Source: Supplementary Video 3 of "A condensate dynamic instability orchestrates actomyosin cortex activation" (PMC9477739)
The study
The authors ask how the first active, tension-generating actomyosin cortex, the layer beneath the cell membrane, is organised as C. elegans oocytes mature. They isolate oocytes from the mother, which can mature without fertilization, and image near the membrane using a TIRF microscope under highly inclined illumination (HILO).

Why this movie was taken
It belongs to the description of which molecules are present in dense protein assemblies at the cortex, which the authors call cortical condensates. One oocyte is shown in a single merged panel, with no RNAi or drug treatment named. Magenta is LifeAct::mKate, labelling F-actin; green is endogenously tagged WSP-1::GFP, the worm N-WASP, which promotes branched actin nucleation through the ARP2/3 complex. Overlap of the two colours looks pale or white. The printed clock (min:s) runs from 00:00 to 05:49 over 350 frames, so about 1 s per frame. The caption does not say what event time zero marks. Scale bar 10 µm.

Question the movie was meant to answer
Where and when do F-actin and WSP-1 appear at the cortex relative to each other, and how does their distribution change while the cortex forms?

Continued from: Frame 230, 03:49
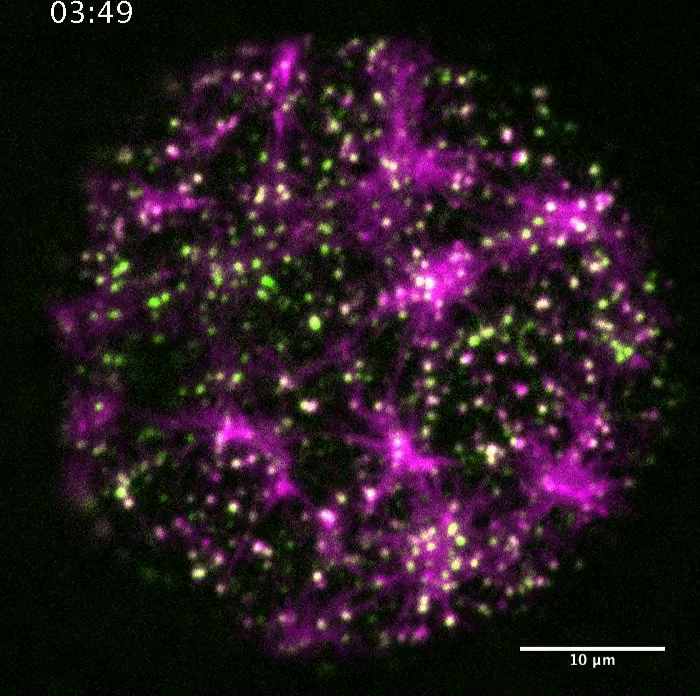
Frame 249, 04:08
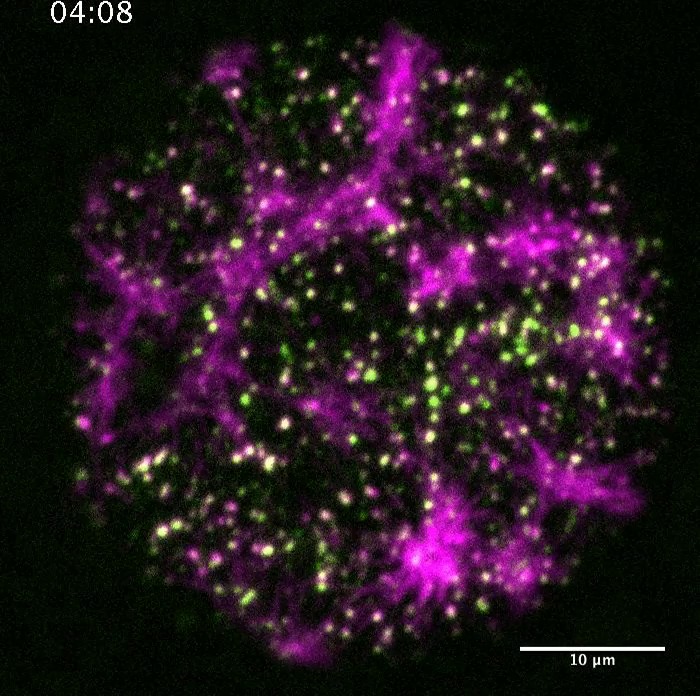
The oocyte is losing WSP-1 inside its densest F-actin foci, so these masses can persist without detectable local WSP-1. Right of centre, the bright mixed cluster in the contracting focus loses WSP-1 by about 03:58; the F-actin mass remains, then hollows and shrinks by 04:08. The crowded puncta vanish rather than merging into a lasting body. At bottom centre, mixed puncta also lose WSP-1 as the meshwork over them condenses into a dense star by 04:02–04:08. Dense actin may suppress WSP-1, but puncta finishing their own cycle would look the same. The central star fades as this one grows, and upper-central meshwork thickens into a long band reaching the left side.

Between foci, the left arm of the curved WSP-1 group becomes mixed by about 03:55–03:58, turns F-actin-rich near 04:02, then fades. The C-shaped part beside it keeps strong WSP-1 and little LifeAct throughout, so handover timing varies even between neighbours, perhaps with renewed recruitment there.

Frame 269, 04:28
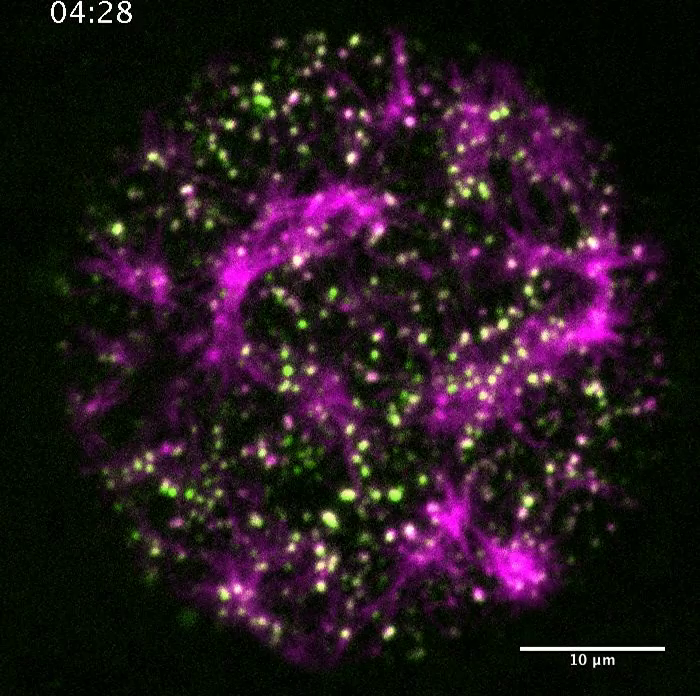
The oocyte's long-lasting C-shaped WSP-1 group finally ends, breaking into smaller, separate puncta. It stays bright until about 04:18, then weakens by 04:25–04:28, so its delay was a prolonged WSP-1 phase, perhaps sustained by repeated recruitment, rather than a permanent state. A broad F-actin meshwork thickens over it at the same time. That timing fits actin suppressing WSP-1, but it also makes LifeAct gain within the puncta hard to judge. A column of WSP-1-rich puncta near the centre gives up its WSP-1 by about 04:18 under much sparser filaments.

The meshwork again replaces old pulses. The upper-central band thins at its link to the top edge and thickens into a dense curved arc by 04:25, while the hollowed focus beside it disperses. Bottom centre, the star shrinks as its neighbour condenses into a compact mass. At upper right, meshwork spreads among WSP-1 puncta that were already there and barely converge, which suggests local assembly, with WSP-1 still punctate and not tracking the network.

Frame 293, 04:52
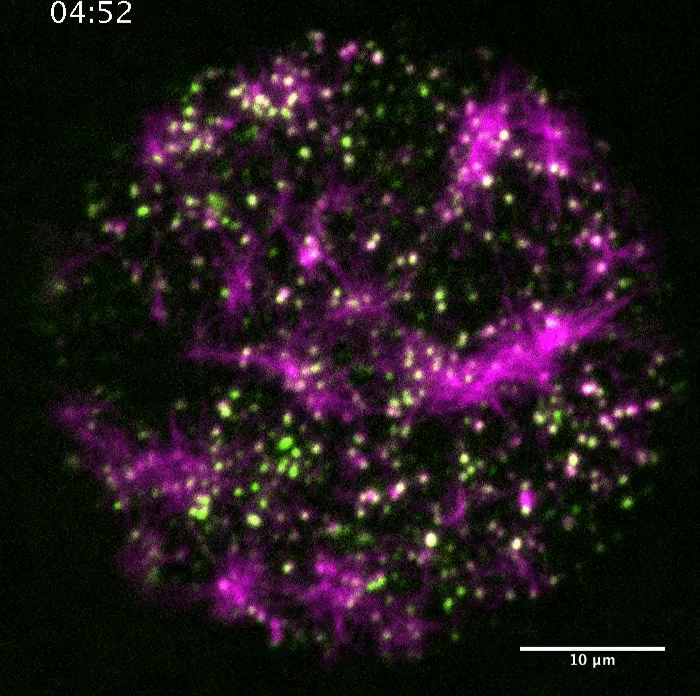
The oocyte takes one large assembly through a clear handover at lower right: a mixed, WSP-1-containing body enlarges until about 04:40–04:44, then loses most of its WSP-1 by 04:52, leaving an F-actin-dominated body with a small mixed remnant. Little meshwork covers it, so large assemblies can switch within roughly 8 s, perhaps once actin grows enough to stop WSP-1 recruitment. At lower left, another curved WSP-1 cluster gathers by 04:44 and weakens by 04:52, so such groups recur.

The upper-central arc breaks by about 04:36–04:40 and dissolves, while mixed puncta on its inner flank draw together into a compact, F-actin-rich cluster. Right of centre, broad meshwork narrows into a dense oblique band by 04:40–04:44, and the row of mixed puncta along its flank later thins out. Unlabelled myosin probably compacts both, with filament turnover contributing. The upper-right meshwork condenses too, as the bottom foci fade and filaments thicken at lower left.

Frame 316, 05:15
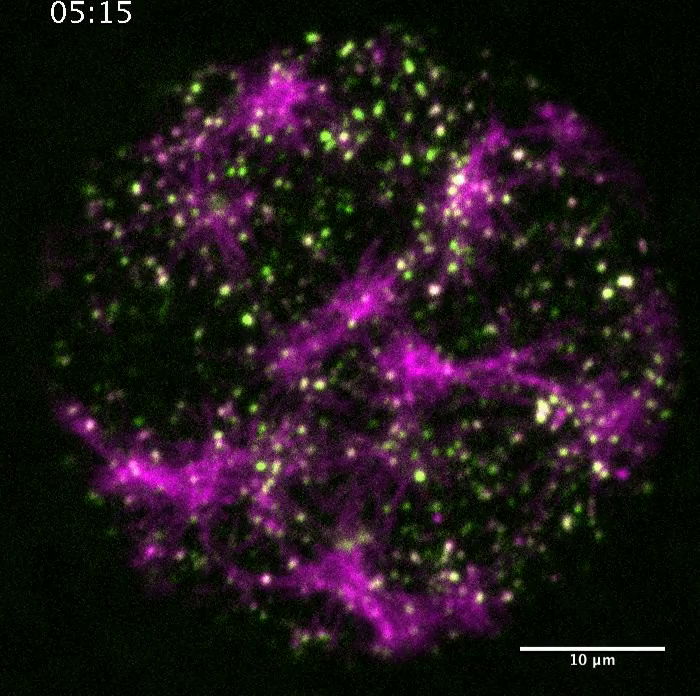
The oocyte takes the large lower-right assembly through to the end of its cycle: its F-actin-dominated body, nearly free of WSP-1 at 04:52, shrinks to a small spot by about 05:04–05:07 and is gone by 05:15. A bright mixed punctum below centre does the same, turning F-actin-dominated by about 05:04 and vanishing by 05:11–05:15. Both lie under little meshwork, so large bodies probably also need continued nucleation to persist. New WSP-1-rich puncta fill the top of the cortex, and a cluster gathers below the oblique band around 05:00–05:04, later compacting into a mixed body.

The oblique band thins from its right side into a strand while its left end condenses into a focus, and a neighbouring star lengthens into a bundle above it. The upper-right focus narrows, and mixed puncta crowd at its lower end by 05:04–05:11. They appear and brighten there with hardly any inward movement, 0.3 µm at most in 16 s, so new assembly explains the crowding better than contraction does, and filament loss probably narrows the focus. The upper-left, lower-left and bottom foci thicken, so pulsing continues.

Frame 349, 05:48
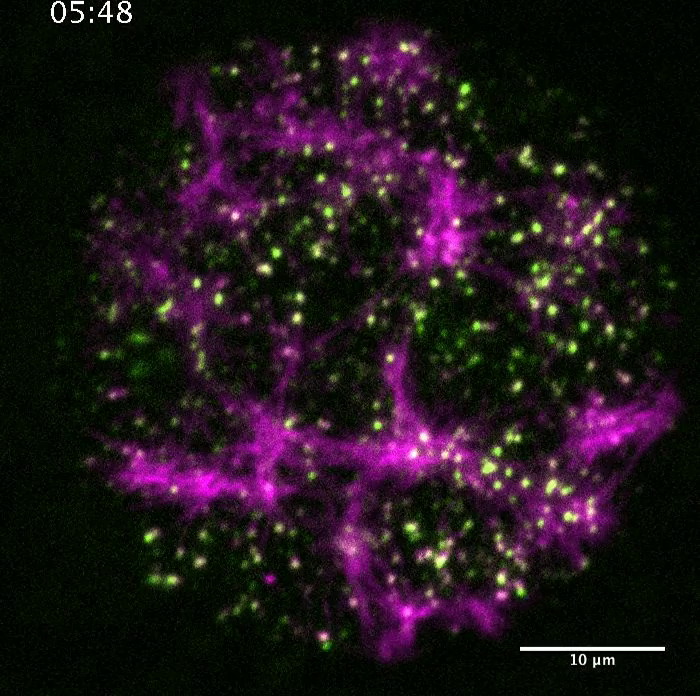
The oocyte is still cycling its cortical assemblies as the movie ends, so the cortex has not yet settled into a uniform layer. The mixed body below the old oblique band hands over in pieces: its upper part turns F-actin-rich by about 05:19–05:24, while its last punctum keeps WSP-1 until about 05:34 and fades by 05:43. Near the right edge, bright mixed puncta under little meshwork lose WSP-1 one after another between about 05:24 and 05:35, leave F-actin-only remnants and vanish by about 05:43. A WSP-1-rich cluster at upper centre, bright until 05:37, then breaks into smaller puncta. These staggered endings, even within one group, again favour local timing, while new WSP-1-rich puncta fill the upper right.

The meshwork now links neighbouring pulses. The bundle above the band thins into a strand reaching the upper-right focus by 05:32–05:37, then nearly disappears. The focus beneath it tapers downward into a dense new transverse band. These links could bear tension from unlabelled myosin, though filament loss could also narrow them. At the upper-right focus, the crowded mixed puncta become F-actin-dominated by 05:48, so crowding there does not preserve WSP-1.

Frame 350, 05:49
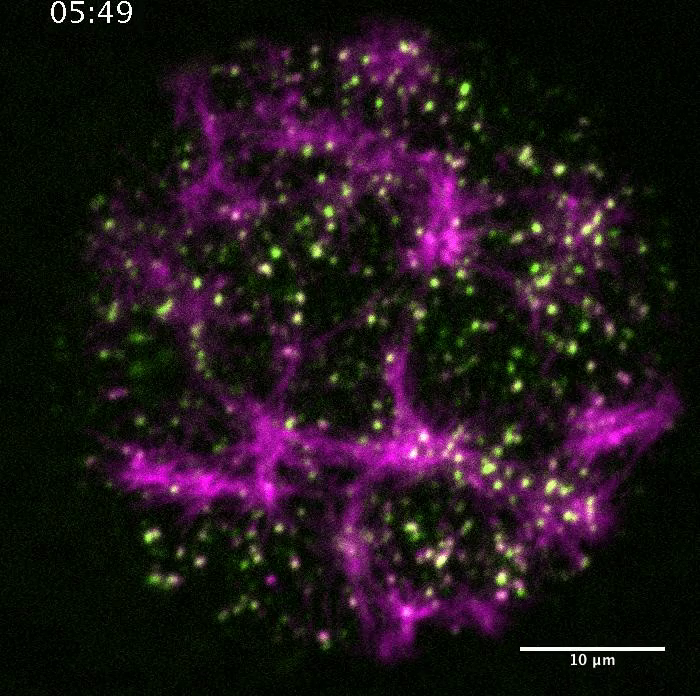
The oocyte's cortex does not visibly change in this final second: the transverse F-actin band, its upright and downward branches and the surrounding puncta keep their places and composition, and small differences in brightness are no larger than frame-to-frame noise. This stability fits the earlier timings, since WSP-1 loss takes several seconds and the F-actin foci remodel over roughly 10–20 s. One-second sampling is therefore fast enough to support the WSP-1-before-F-actin order.

The movie ends with WSP-1-dominated, mixed and F-actin-rich puncta still side by side, so assemblies remain unsynchronised. WSP-1 stays punctate while much of the connected meshwork contains little of it, which probably means another nucleator, perhaps a formin, builds those filaments. The linked bands could be a step toward a continuous, tension-bearing cortex, or just another set of pulses; the movie stops too soon to tell, and myosin is unlabelled.

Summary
The oocyte runs two dynamic F-actin systems at its cortex. One is a population of short-lived assemblies that gain WSP-1, then F-actin, lose WSP-1 and vanish, with a median life of about 30 s. WSP-1 probably drives ARP2/3 branching, and the filaments disassemble once nucleation stops. The clearest cases are a pair born around 01:04 that hands over by 01:30, an enlarged body at 02:29–02:39, and a large lower-right assembly that loses most WSP-1 by 04:52 and is gone by 05:15. The other system is a meshwork of pulsing foci, remodelled over roughly 10–20 s mainly by filament turnover and, at many foci, by a weak contraction that draws puncta in by a few tenths of a micron.

The balance shifts over the movie. At 00:00 bright mixed puncta dominate over a faint meshwork. Dense foci build within the first 30–60 s, and the dense meshwork then fluctuates without a lasting rise. Longer bands come and go from about 02:48. The puncta stay numerous, but their LifeAct signal falls by roughly 40% and their WSP-1 by roughly a quarter; WSP-1-dominated ones rise from about a fifth to over a third. The cortex is still cycling when the movie ends.

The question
The movie answers this partly. In isolated assemblies under little meshwork, WSP-1 usually rises first, by a median of about 3 s (F-actin led in about a fifth), and it falls first more consistently, about 6 s before F-actin. Clear examples are 01:04–01:30, 01:38–01:47, 02:42–02:56 and 03:18–03:28. Location is also clear: WSP-1 stays in puncta, while F-actin occupies both puncta and a meshwork containing little WSP-1. Over time, puncta lose F-actin while the dense meshwork keeps its level after the first minute. The start of assembly formation and the finished cortex are not shown, time zero is undefined, and one oocyte without perturbation cannot establish cause.

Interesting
1. F-actin becomes relatively more prominent in the meshwork because it declines in puncta, not because the meshwork keeps growing. Uniform LifeAct bleaching could dim both but would not change their ratio. The two networks may compete for actin, or upstream signals may switch. The change in balance is fairly certain; competition is a guess. Test: deplete the formin CYK-1 or inhibit ARP2/3, then measure F-actin in both networks.

2. WSP-1 loss follows actin gain, even in large bodies, but the delay varies; the C-shaped group kept WSP-1 until about 04:18–04:28. Branched actin probably removes its own nucleation promoter. In the study's movie of an oocyte strongly depleted of ARX-2, WSP-1 stays in large patches for nearly three minutes while F-actin meshwork persists between them, and in reconstitution actin polymerisation limits N-WASP condensates (PMC11648614). The order is well supported here and feedback is now likely, though one depleted oocyte is thin evidence. Test: restore ARP2/3 activity acutely and see whether the WSP-1 patches dissolve.

3. Foci relocate beside fading ones, and at many of them puncta move inward at about 10–25 nm/s, well above matched places without foci, although the central streak at 01:30 and the upper-right focus at 05:11 show no such movement. In companion movies of this study, NMY-2 gathers in such foci, so myosin is the likely motor. In C. elegans zygotes, active RhoA and NMY-2 colocalise in similar pulsing foci (PMC5354522); whether RhoA and a refractory period act here is a guess. Test: image RhoA activity and NMY-2 with LifeAct, then deplete NMY-2 and track puncta.

